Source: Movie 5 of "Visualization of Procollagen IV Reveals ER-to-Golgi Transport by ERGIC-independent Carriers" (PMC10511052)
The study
The authors put a cysteine-free GFP tag on the collagen IV α1 chain (cfSGFP2-col4a1), express it in human HT-1080 sarcoma cells, add ascorbic acid to start its export from the ER, and film its movement. They also knock down candidate transport factors.

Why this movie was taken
Secretion has two steps, ER to Golgi and Golgi to cell surface, and the second is examined here. Movies 4-6 are control, shSar1 and shSLY1/SCFD1 cells, so by order this should be shSar1 (Sar1 is a small GTPase of the COPII coat). Green is cfSGFP2-col4a1. The red channel (yellow where it overlaps green) is not identified in the available text; it may be the ER marker PDI-mCherry. Single confocal view, pinhole 7 Airy units, one image every 4 s. The clock runs from 02:48:00 to 02:56:00 (read as h:min:s); its zero is not stated, possibly ascorbic acid addition. Printed scale bar 20 µm.

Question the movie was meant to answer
How does tagged procollagen IV behave between the Golgi and the cell surface when Sar1 is knocked down, compared with control cells?

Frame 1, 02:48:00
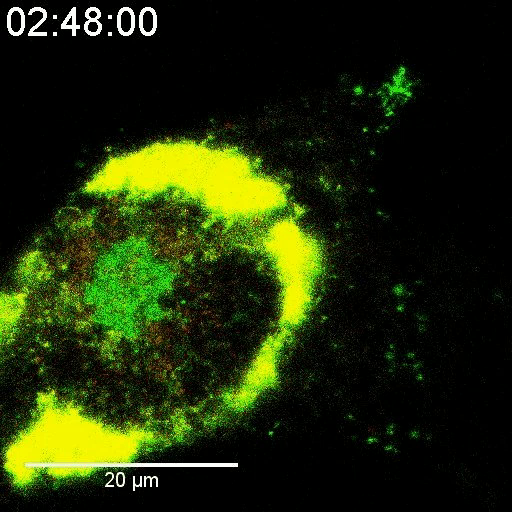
Type IV procollagen is assembled from three α chains in the ER, where ascorbate-dependent prolyl hydroxylation stabilises the triple helix. The roughly 400 nm trimer then leaves through COPII-dependent exit sites, crosses the Golgi and travels in post-Golgi carriers to the plasma membrane. Sar1-GTP starts COPII coat assembly, so its depletion should mainly impair the first step. This movie asks whether cargo that has reached the Golgi still moves on normally, which needs the control movie for comparison.

In this HT-1080 cell, procollagen is heavily concentrated in large peripheral masses where it overlaps the second marker. If that marker is PDI, these are ER regions packed with cargo, consistent with slow export, although overexpression could also fill them and saturation hides their true load. An irregular patch about 8 µm across carries tagged collagen with little second marker; it is probably the Golgi, beside a dark area that may be the nucleus. Export therefore seems not to be fully blocked, perhaps because some Sar1 remains. Small collagen-positive puncta and a branched cluster lie far out, probably in thin peripheral cytoplasm. They could be carriers, endosomes or collagen already deposited outside; only their motion can begin to separate these.

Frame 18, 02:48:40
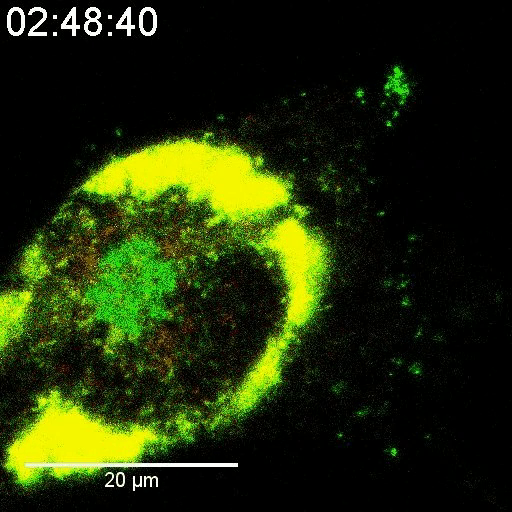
Many collagen-positive structures in the thin periphery are mobile, while the large stores of procollagen barely change. Over 40 s, puncta along the lateral margin rearrange by up to a few micrometres, and some appear or fade, so most identities cannot be followed with confidence. This favours vesicles inside the cell over collagen fixed in the matrix, at least for the moving ones. One bright punctum beside the far cluster behaves differently and holds its place within about 0.5 µm throughout, as a tethered vesicle, an endosome or deposited collagen would. Microtubule motors probably carry the mobile ones, but no consistent outward direction is evident, so secretory carriers and endosomes both remain possible. The far cluster gradually loses its side branches and becomes more compact, perhaps as its vesicles gather or the cell margin holding it changes shape.

The probable Golgi keeps its tagged collagen, with no clear drainage and no carrier that can be traced leaving it. Forty seconds is short, and arriving cargo could balance departures. The peripheral masses, the putative ER, also persist, but saturation would conceal modest loss. Mobile puncta are compatible with post-Golgi traffic continuing despite the presumed Sar1 depletion, but do not yet demonstrate secretion.

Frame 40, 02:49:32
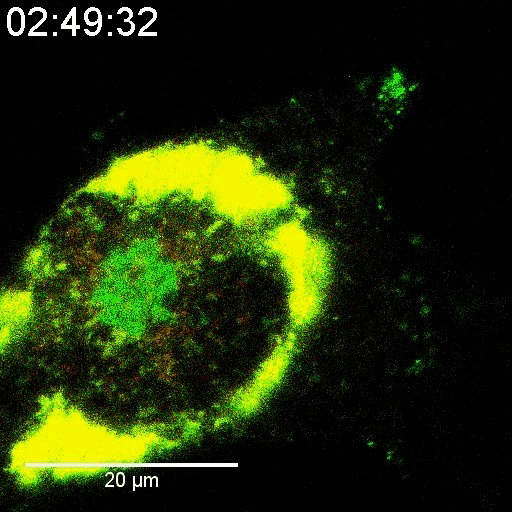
A procollagen-positive vesicle now comes to the thin cell edge, pauses and leaves again, while the Golgi-like patch keeps its cargo. Between 02:48:40 and 02:48:44 it appears to move about 1.6 µm along the edge to a spot between the cell body and the far cluster, faster than drift of the margin, so probably on a cytoskeletal track. It holds there until 02:48:56, then the spot empties. The bright punctum that had been still beside the cluster loses about half its brightness between 02:48:44 and 02:48:48 while its neighbours stay bright. Partial discharge or the departure of one of several vesicles could each explain this.

Elsewhere, puncta shift, fade and reappear with no shared outward path, and disappearance alone is not evidence of secretion. The far cluster stays dense until late in the interval, then loosens slightly, with one punctum at its outer side; it reads as a changing group of vesicles, perhaps held near a cell tip.

Between the Golgi-like patch and the upper procollagen-rich mass, a rod lengthens to about 2 µm. It appears to carry both markers, so if the second is PDI, it is more likely an ER tubule than a post-Golgi carrier.

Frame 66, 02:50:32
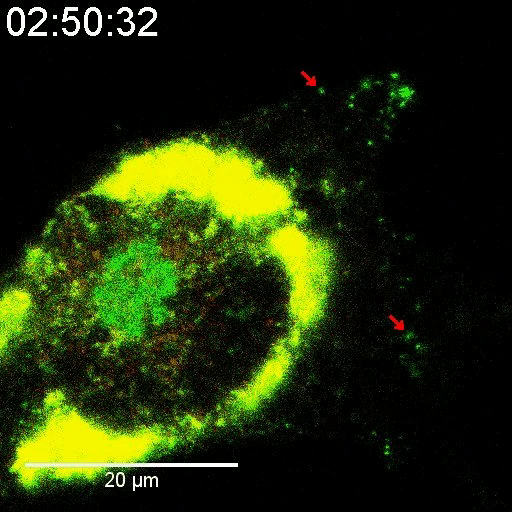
Procollagen vesicles now make short, fast moves and then stop at the thin margin, as carriers delivered to a docking site would. The vesicle the authors mark between the cell body and the far cluster waits deeper in the thin cytoplasm until 02:49:44, moves about 2 µm outward within 4 s (at least 0.5 µm/s, a speed typical of microtubule motors), and from 02:49:48 stays within about 0.5 µm. It stops where another vesicle paused a minute earlier, so the site is used again. Probably it is tethered at the plasma membrane or caught in cortical actin; an endosome could look similar. The second marked vesicle, nearer the lateral margin, runs about 2.5 µm obliquely outward and along the edge between 02:50:20 and 02:50:28, then also stops. Both remain visible, so no release has been seen.

The far cluster spreads over several micrometres and loses more than a third of its procollagen signal, while a bright focus persists at its outer side. The Golgi-like patch stays equally bright, so bleaching is an unlikely cause; vesicles releasing cargo or leaving would both fit. No carrier can be traced from the patch. The two-marker rod changes length and angle but persists, still compatible with an ER tubule.

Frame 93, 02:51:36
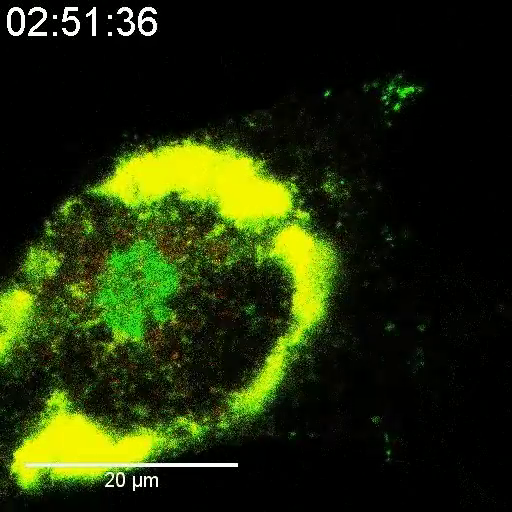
A procollagen vesicle paused at the lateral margin is lost abruptly, as a docked carrier discharging its cargo could be. This marked vesicle stays at its stopping place from 02:50:28 to 02:51:04, about 36 s, and is gone in the next image 4 s later, while a neighbouring punctum about 1 µm away stays bright. A general focus shift is therefore unlikely, but fusion and quick departure along the margin cannot be told apart at this image rate.

The other marked vesicle, between cell body and far cluster, has been held since 02:49:48. At 02:50:56, the last image in which it is marked, it loses about half its peak brightness and becomes a broader, faint patch that lingers to 02:51:28. Cargo spreading after fusion would look like this, as would several dim vesicles crowding the site. By 02:51:36 a compact, bright punctum lies about 0.6 µm away; after half a minute without one, it is more likely a new arrival than the same vesicle.

In the far cluster, the vesicles spread toward the cell body are gone from view by the end, and the group becomes compact again, consistent with gathering near a cell tip, though its total signal keeps falling. The Golgi-like patch keeps its cargo, with no traceable departure.

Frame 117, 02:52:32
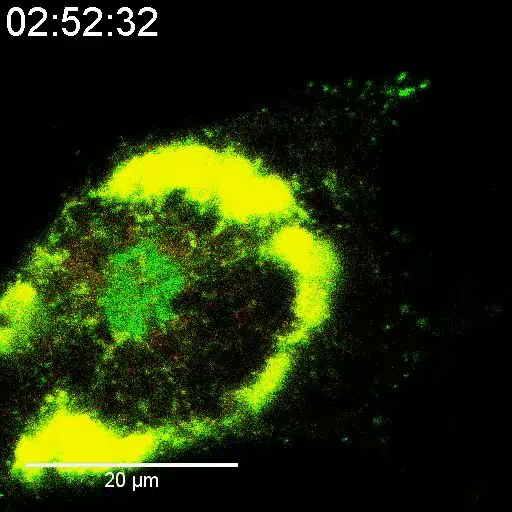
Procollagen vesicles now extend along the thin cell edge instead of being confined mainly to the tip. From about 02:51:52, puncta appear between the far cluster and the paused-vesicle site closer to the cell body, and by 02:52:32 they form a loose row several micrometres long, while the cluster itself breaks into fewer, separate grains. A row like this suggests a shared track, probably microtubules running along the margin. It could hold carriers heading for the tip or vesicles, including endosomes, returning from it, because most single puncta cannot be followed between images.

The paused-vesicle site changes occupant. The compact punctum there shifts about 0.6 µm toward the tip by 02:51:44, no bright punctum lies at the site at 02:51:56, and another is in place from 02:52:16. One patch of cell edge is thus reused as a stopping place, as expected of a preferred docking site or of a local trap in the cortex; no release is seen.

The Golgi-like patch changes outline slightly but keeps its cargo, with no traceable departure. The procollagen-rich band beside the probable nucleus narrows at one point, perhaps through ER remodelling or a small focus shift rather than export.

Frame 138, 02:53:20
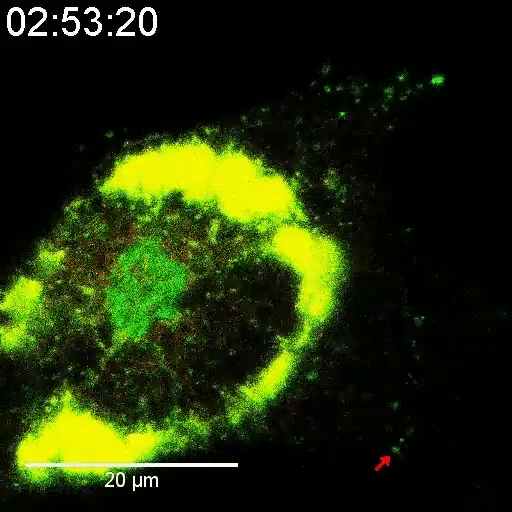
Procollagen vesicles now collect at the far tip of the cell, as carriers brought there along the margin would. At 02:52:32 the brightest grains lie about 3 µm short of the tip. By 02:52:48 they form a line reaching it, and from 02:53:04 most of their signal is in one compact focus there, with fainter puncta behind. This favours net outward transport, probably on microtubules, though forward movement of the tip itself could contribute. The focus persists, so the vesicles appear to wait there without visible release.

The newly marked punctum at the lateral margin stays within about 1 µm from 02:52:48 to 02:53:20, drifting slightly out and back, as if tethered or confined by cortical actin. The punctum nearer the cell body also still occupies its site.

From the base of the Golgi-like patch, a strand lengthens to about 4 µm by 02:53:12, then becomes less distinct. It seems to carry both markers, so it may be an ER tubule; no carrier detaches, and the patch keeps its cargo.

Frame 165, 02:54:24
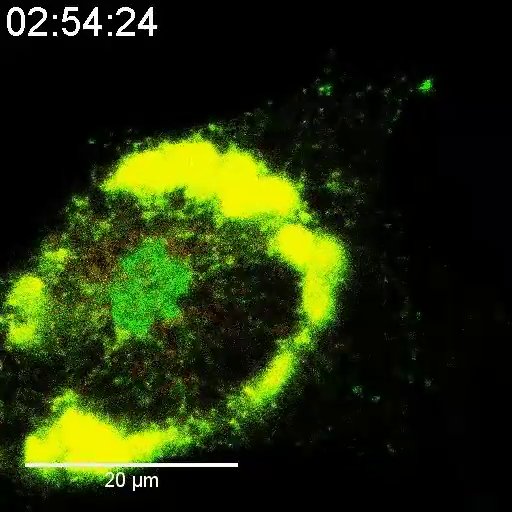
Two procollagen vesicles marked by the authors hold almost still at the thin margin and then fade abruptly, the sequence expected if carriers dock and discharge cargo. The lateral one stays within about 1.3 µm from 02:52:48, is nearly motionless from 02:53:32 to 02:54:12, and drops to a faint trace in the next image, 4 s later. One just behind the tip, marked from 02:53:48, stays within about 0.5 µm and loses most of its signal between 02:54:08 and 02:54:12. The nearby tip focus stays bright, so a general loss of focus is unlikely; the wide-open pinhole also makes small focus shifts matter less. Fusion is plausible, but no spreading flash of cargo is seen, and fast departure would look the same. A punctum between tip and cell body barely moves, so loss is not universal.

The tip focus drifts about 1.2 µm back over the minute while fainter puncta behind it thin out. That is far slower than typical motor-driven runs, so the cell edge holding it is probably retracting; some of the earlier advance may likewise have been edge movement.

The Golgi-like patch keeps its cargo. The two-marker strand at its base shortens to a stub without releasing a carrier, which favours a dynamic ER tubule.

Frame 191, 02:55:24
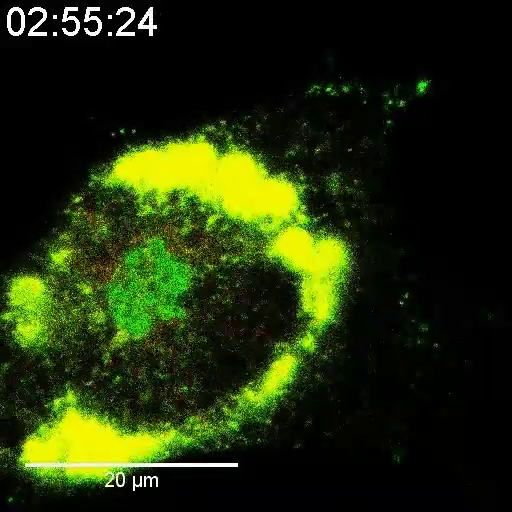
Procollagen vesicles fill the thin cell edge again, so the thinning noted a minute ago was temporary and the margin is resupplied. Up to 02:54:52 the region between tip and cell body holds mainly one small group. By 02:55:04 separate grains spread along the edge, and by 02:55:24 they form a row about 5 µm long, with another small group just behind the tip. As at 02:52:32, such a row suggests vesicles using a common microtubule track. Their source is unseen: they could be new carriers from the Golgi, vesicles returning from the tip or endosomes, or could have come up into focus.

The tip focus persists and drifts back by only about 0.5 µm, consistent with slow edge retraction and held cargo. Where the marked lateral vesicle was lost, a dim punctum lies within about 1 µm through most of the interval. Either part of that vesicle's cargo remained or another vesicle has taken the site, so the loss need not have been complete. Other lateral puncta change sites without traceable paths.

The Golgi-like patch keeps its cargo, and the two-marker strand at its base briefly lengthens and shortens again, as an ER tubule would. Traffic therefore continues despite the presumed Sar1 depletion, but no release is seen.

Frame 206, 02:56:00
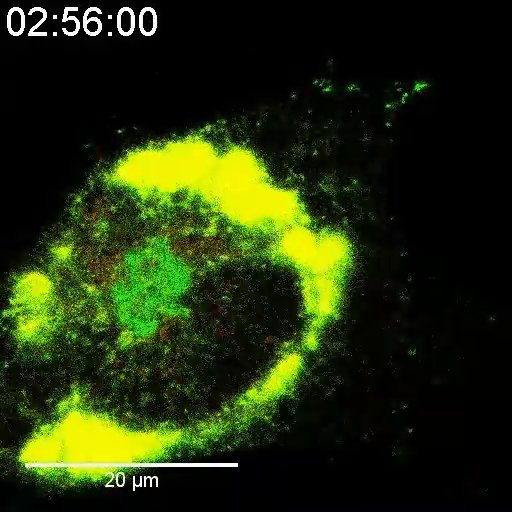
Procollagen vesicles regroup at the cell edge without visible release. The compact tip focus draws out into a string of grains trailing about 3-4 µm toward the cell body, while the row along the margin thins to two main groups. Vesicles may be sharing a track, but arrival and backward movement cannot be told apart. Near the lateral margin, one bright punctum stays roughly in place from about 02:55:36, perhaps tethered, and the dim one at the earlier marked site also remains.

The Golgi-like patch still keeps its cargo. The collagen-rich lobe on its nuclear side, already present for several minutes, is drawn out into a finger with little second marker; it is probably a Golgi extension, and no carrier detaches. The two-marker strand shrinks to a spot.

Over eight minutes, procollagen signal at the tip falls by about three quarters and at the lateral margin by still more, while the Golgi-like patch stays equally bright. Bleaching alone would not do this, so peripheral cargo is probably lost faster than it is replaced, by release or by return inward. The paper's control cell shows the same pattern, with vesicles that pause for 80-125 s and then vanish. Post-Golgi movement is therefore not abolished by the presumed Sar1 depletion, though one cell each cannot show equal rates.

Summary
Type IV procollagen folds in the ER, leaves through COPII-dependent exit sites, crosses the Golgi and reaches the surface in carriers. Throughout this movie, most visible procollagen stays in large masses, probably ER if the second marker is PDI, and a collagen-rich, marker-poor patch, probably Golgi, keeps its brightness without a traceable departure. Saturation hides changes within the masses, and balanced arrival and exit could hide flux through the patch.

The thin periphery is active. Vesicles make runs of about 2-2.5 µm in 4-8 s (02:49:44, 02:50:20), stop at the margin for some 20-85 s, and are lost or dim sharply within single 4 s steps (02:50:56, 02:51:08, 02:54:12, 02:54:16). This fits docking and release, but also fast departure. The tip cluster is dense at 02:48:00, becomes part of a row along the edge by 02:52:32, gathers in one tip focus from 02:53:04 and becomes a string at 02:56:00. Its procollagen signal falls by about three quarters overall.

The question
Largely answered for behaviour, not for rate. In this presumed shSar1 cell, procollagen vesicles run to the margin, pause and are lost. The control cell does the same: its marked vesicles hold still for 80-125 s and then vanish, and its peripheral signal also falls by more than two thirds while its Golgi stays bright. A near-normal second step therefore fits best. That agrees with later work placing the Sar1 requirement for procollagen IV at ER exit (PMC11930776). The shSar1 clock reads about 1 h 23 min later than the control; if zero is ascorbate addition, cargo may have reached this stage later, but the filming time was chosen. Cargo in the Golgi-like patch is consistent with incomplete block of ER export. No carrier is traced from Golgi to surface, some puncta may be endosomes, and few cells were filmed (three for shSar1), so rates need more cells and confirmed knockdown.

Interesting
1. One spot on the edge is used repeatedly: vesicles stop there at 02:48:44, 02:49:48 and 02:52:16, with empty gaps between. In HeLa cells, cargoes including collagen X are secreted at hotspots beside focal adhesions (PMC6605799), so this could be such a site, or an endosome collection point. Reuse is clear, function uncertain. Label paxillin, Rab6 and an endosomal marker, and image surface GFP with antibody on unpermeabilised cells.

2. Peripheral procollagen falls steeply at the tip and lateral margin while the Golgi-like patch stays equally bright. Bleaching is unlikely and general focus loss not favoured; release exceeding supply, or return of vesicles inward, remain. The control shows the same fall, so it is not specific to Sar1 loss. The loss is clear, its cause uncertain. Photoactivate Golgi cargo and follow puncta in z-stacks.

3. The Golgi-like patch and neighbouring masses shift together by about 1-2 µm toward the lateral margin, while the tip focus retracts about 2 µm from 02:53:04 to 02:56:00. The cell body may be moving forward as the tip withdraws, shortening carrier travel. Stage drift could contribute to the body shift, but not to the opposite tip movement. Use fixed beads and a membrane marker.

